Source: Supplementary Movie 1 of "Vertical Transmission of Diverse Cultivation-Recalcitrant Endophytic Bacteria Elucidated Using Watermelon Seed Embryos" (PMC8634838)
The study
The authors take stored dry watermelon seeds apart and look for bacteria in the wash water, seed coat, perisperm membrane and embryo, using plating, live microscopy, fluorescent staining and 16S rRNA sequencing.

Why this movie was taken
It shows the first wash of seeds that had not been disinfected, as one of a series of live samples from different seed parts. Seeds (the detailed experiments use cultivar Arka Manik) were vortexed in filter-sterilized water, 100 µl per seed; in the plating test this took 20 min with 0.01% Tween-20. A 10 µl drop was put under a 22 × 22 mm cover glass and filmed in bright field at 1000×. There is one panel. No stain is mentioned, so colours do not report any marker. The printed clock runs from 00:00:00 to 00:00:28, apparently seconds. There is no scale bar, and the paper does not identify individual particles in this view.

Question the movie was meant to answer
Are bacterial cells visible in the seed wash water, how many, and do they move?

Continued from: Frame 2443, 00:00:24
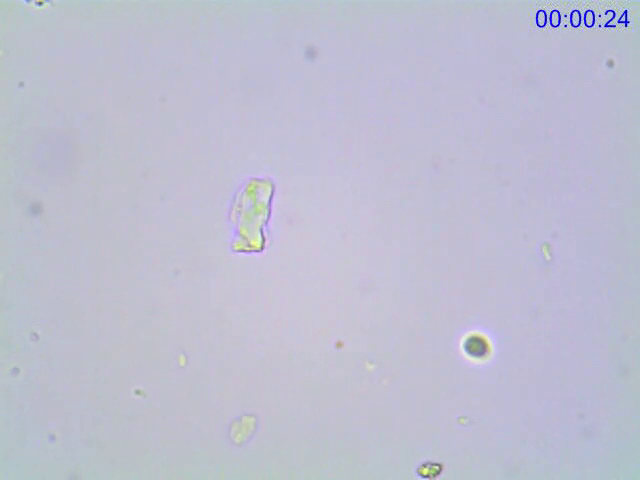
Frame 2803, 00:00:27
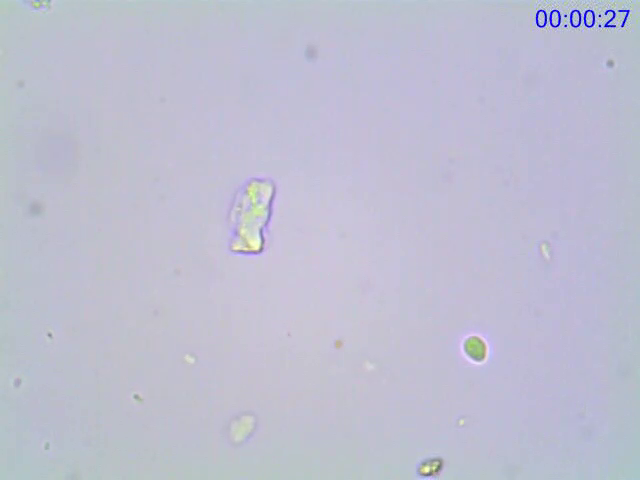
The rods washed from the seed surface get their fairest motility test yet, and none swims. The angular plate stays put for more than three seconds, so the slide is essentially still. One short rod swings from upright to crosswise and then to oblique, and another tips back and forth several times between crosswise, oblique and steep, both wandering less than about a body length. Such reversals without travel are what thermal rotation gives. A third keeps its tilt and place, so it may be stuck to the glass. Three tiny dots near one edge creep in different directions, two by about a rod length or less and one by about one and a half, which fits independent Brownian steps better than shared flow. Feeble or intermittent motility in a rewetting cell is not excluded.

Specks appear and fade singly, probably by crossing the focal depth, so a single count remains a minimum. The haloed body, sharper after refocusing, is a smooth oval that turns slowly. It could be a spore, alga or yeast; without division or budding, and with an interior that darkens and clears with focus, its tint cannot settle which.

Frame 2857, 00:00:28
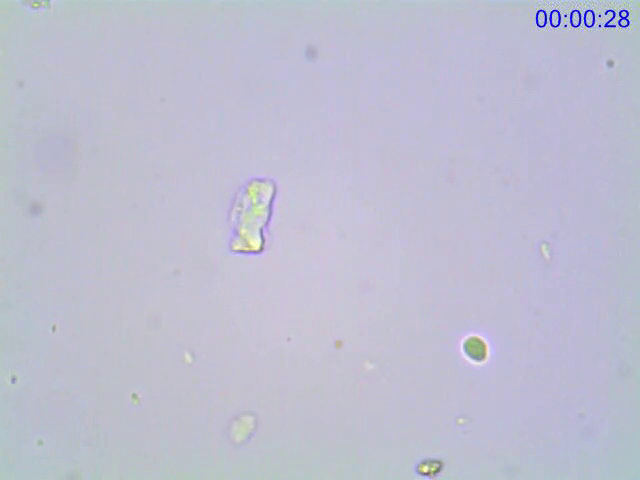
The rod candidates washed from the seed surface still turn without travelling, so the movie ends with no demonstrated swimmer. With the angular plate still in place, the rod between it and the large pale oval swings from oblique to steep within about half a second, shifting far less than its length. A nearby one becomes more compact and two-lobed, either a rod tilting on end or a cell pair or fragment seen from a new side. The rod beyond the haloed oval keeps its angle, supporting attachment to the glass.

Three tiny dots near the edge again move about a rod length or less. They diverge sideways but share a slight drift the same way, so weak local flow may add to Brownian motion. The larger bodies do not follow.

The haloed oval neither divides nor buds, though half a second is too short to expect either. Overall, the wash contains plausible bacteria among larger seed-surface material, but their identity, viability and true number remain unsettled; dormant or non-flagellated cells would look the same.

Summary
Vortexing frees loosely held material from the seed surface into water, where only cells with working flagella and enough energy could swim. Everything else is turned by Brownian motion or carried by flow. Over 28 s the movie samples many patches of this wash, and most large displacements are slide movements. At 00:00–00:03, small refractile bodies jitter among rounded bodies and an angular fragment. At about 00:05, a rod-like speck turns almost in place, and at 00:06 a large absorbing oval comes into view. At 00:08–00:10, an oblong body rocks without travelling before fast slide movement smears the particles. At about 00:15, a slender rod turns steeply, and at 00:16–00:17 a large creased fragment, probably seed coat or fruit tissue, passes. From about 00:23 to 00:28, several short rods lie beside an angular plate. They tumble back and forth while moving about a body length or less. The wash is thus a patchy mixture of plausible bacteria, spore- or yeast-like bodies and debris, with no division and no demonstrated swimming.

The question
The movie answers this partly. Plausible bacteria are visible, most convincingly as short rods at 00:23–00:28, and singly at about 00:05, 00:15 and 00:18. Splinters could look similar, and nothing here proves identity or viability. Numbers are low and uneven: the last area holds about three or four rod candidates and several tiny dots, while other areas hold almost none. Without a scale, known volume or full depth coverage, no concentration follows. The bodies do move, but as expected from Brownian rotation and small steps, with weak flow probably adding a shared sideways creep in some areas. Nearly all tracked bodies end within about one rod length of where they began, and even the fastest average under two rod lengths per second. The steadiest view, 00:23–00:28, shows no swimmer. Brief or feeble motility remains possible, and streaks, for example at 00:08, 00:10 and 00:17, reflect slide movement.

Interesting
First, the rods turn without travelling. They could be dormant after dry storage, non-flagellated, dead or inert; spore-formers such as Bacillus are reported as dominant in cucurbit seeds (PMC7441238), so some compact bodies may be spores, but none is identified here. I am fairly confident that no sustained swimming appears, but not why. Tracking one still area for hours after rewetting, with viability and flagella staining and a nutrient addition, would separate these.

Second, a smooth, evenly toned oval with a bright halo appears at 00:23–00:28, far larger than the rods. It could be a fungal spore, yeast or alga, suggesting a seed-surface community that includes eukaryotes. Its interior darkens and clears with focus, so real pigment is not shown. My confidence that it is a cell is moderate, and low for its type. Chlorophyll autofluorescence, cell-wall staining and ITS or 18S sequencing would test it.

Third, the large fragment at 00:16–00:17 and the plate at 00:23–00:28 could shelter attached bacteria that free-cell counts miss. This is a guess, since none is resolved on them. Fluorescent DNA staining with confocal imaging, and plate counts before and after gentle sonication of collected fragments, would test it.

